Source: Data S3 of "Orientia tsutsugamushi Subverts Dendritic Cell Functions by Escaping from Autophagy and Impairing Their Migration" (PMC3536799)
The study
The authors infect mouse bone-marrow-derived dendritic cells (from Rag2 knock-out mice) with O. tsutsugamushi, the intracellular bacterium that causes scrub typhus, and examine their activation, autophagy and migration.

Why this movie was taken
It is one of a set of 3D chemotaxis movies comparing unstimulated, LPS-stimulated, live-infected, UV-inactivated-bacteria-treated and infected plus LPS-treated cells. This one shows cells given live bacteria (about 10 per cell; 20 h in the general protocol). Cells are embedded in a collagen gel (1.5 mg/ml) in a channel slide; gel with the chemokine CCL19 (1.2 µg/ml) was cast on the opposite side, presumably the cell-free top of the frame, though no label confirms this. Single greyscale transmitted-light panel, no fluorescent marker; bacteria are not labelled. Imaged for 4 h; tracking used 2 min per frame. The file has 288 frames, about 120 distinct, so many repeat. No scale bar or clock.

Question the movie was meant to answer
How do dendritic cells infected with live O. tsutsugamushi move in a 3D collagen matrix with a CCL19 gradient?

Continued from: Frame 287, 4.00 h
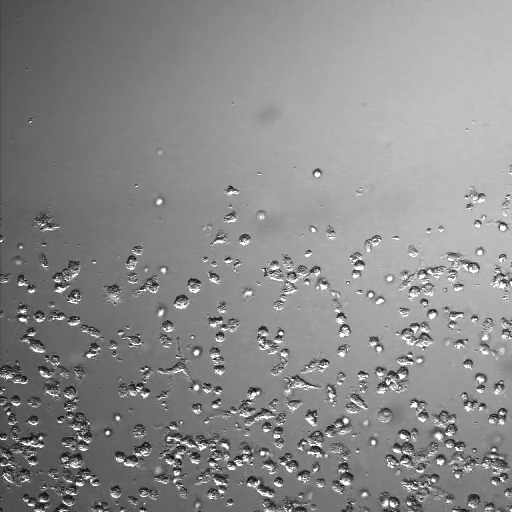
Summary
Dendritic cells crawl through collagen by coupling actin protrusion at the front to actomyosin contraction at the rear; in other work, CCR7 lets them steer up CCL19. Here the population starts mixed, with many round cells and a minority elongated or ruffled (0.00 h). During the first half hour, cells extend and retract on separate schedules, and a few crawl, mostly across the presumed CCL19 axis (0.17–0.41 h). Contacts form and break, so neighbours do not hold cells permanently (0.48–1.10 h). Some cells become star-shaped or multi-armed yet stay anchored (1.61–4.00 h). From about 1.1 h, several cells at or near the border step toward the empty gel in short bursts, but they pause, turn or go back; one climbs two widths and returns completely to its cluster (1.10–2.11 h). The most persistent climber, a spiky border cell, gains four to five cell widths in about two hours, then rounds up and stops by 3.43 h. By 4.00 h only a few bodies lie ahead of the original border, while many round cells and chains remain near their starting places. The motor therefore works in a minority, but polarity is brief and rarely becomes sustained travel.

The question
The movie answers the question largely: cells given live bacteria move little and without a shared direction. A minority crawl slowly and intermittently, at about 1 µm/min during bursts if a cell is about 15 µm wide, and the front edge of the population shifts by less than half a cell width between 0.00 and 4.00 h. Early movement has no shared direction (0.17–0.60 h). Up-axis steps at 1.61, 2.62, 2.92 and 3.93 h suggest a weak, inconsistent bias, countered by return, turning or slipping at 2.11, 3.43 and 4.00 h.

The companion movies, one field per condition, give this meaning. In the LPS movie the front edge moves about fourteen cell widths into the empty gel over the same 4 h, so the assay can show directed migration and the cell-free side is very probably the CCL19 side. Unstimulated cells shift by less than one width, so live-infected cells look more like them than like LPS-matured cells. Cells given both live bacteria and LPS advance about seven widths. Infected populations can therefore still migrate when LPS drives maturation, though less far than with LPS alone. The UV-inactivated movie shows a small shift, about two widths, but its contrast changes over time. Bacteria, the gradient and viability are unmarked, so whether infected cells fail to raise CCR7, fail to hold polarity or are unhealthy remains open. Infection need not slow dendritic cells: *Toxoplasma* makes them hypermigratory in collagen, more so with CCL19 [PMC4583262]. Single-cell tracks, with steps across and along the axis measured separately, are still needed.

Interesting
1. A multi-armed cell keeps long processes from about 1.6 to 4.00 h without leaving its place. Protrusion may be uncoupled from rear contraction, adhesion may be too strong, or this may be a macrophage-like cell from the culture. I am confident of the behaviour, but not the cause. Imaging F-actin, myosin and CD11c/F4/80, with myosin or integrin perturbation, would test this.

2. The best climber becomes a refractile, motionless sphere by 3.43 h, and more bright, rounded bodies seem visible from about 1 h onward than at the start. They could be dying cells, detached cells or cells changing depth. I am sure of the climber's rounding, but only moderately sure of the wider increase, which automatic counting did not settle. Z-stacks with a viability dye and labelled bacteria would separate these.

3. Some chains persist from 0.00 to 4.00 h, while other contacts dissolve within minutes. Persistent chains could reflect stable adhesion, collagen structure or simply nonmotile cells. I am confident of the contrast, but the cause is a guess. Collagen reflection imaging, adhesion blocking and lower cell density would help.

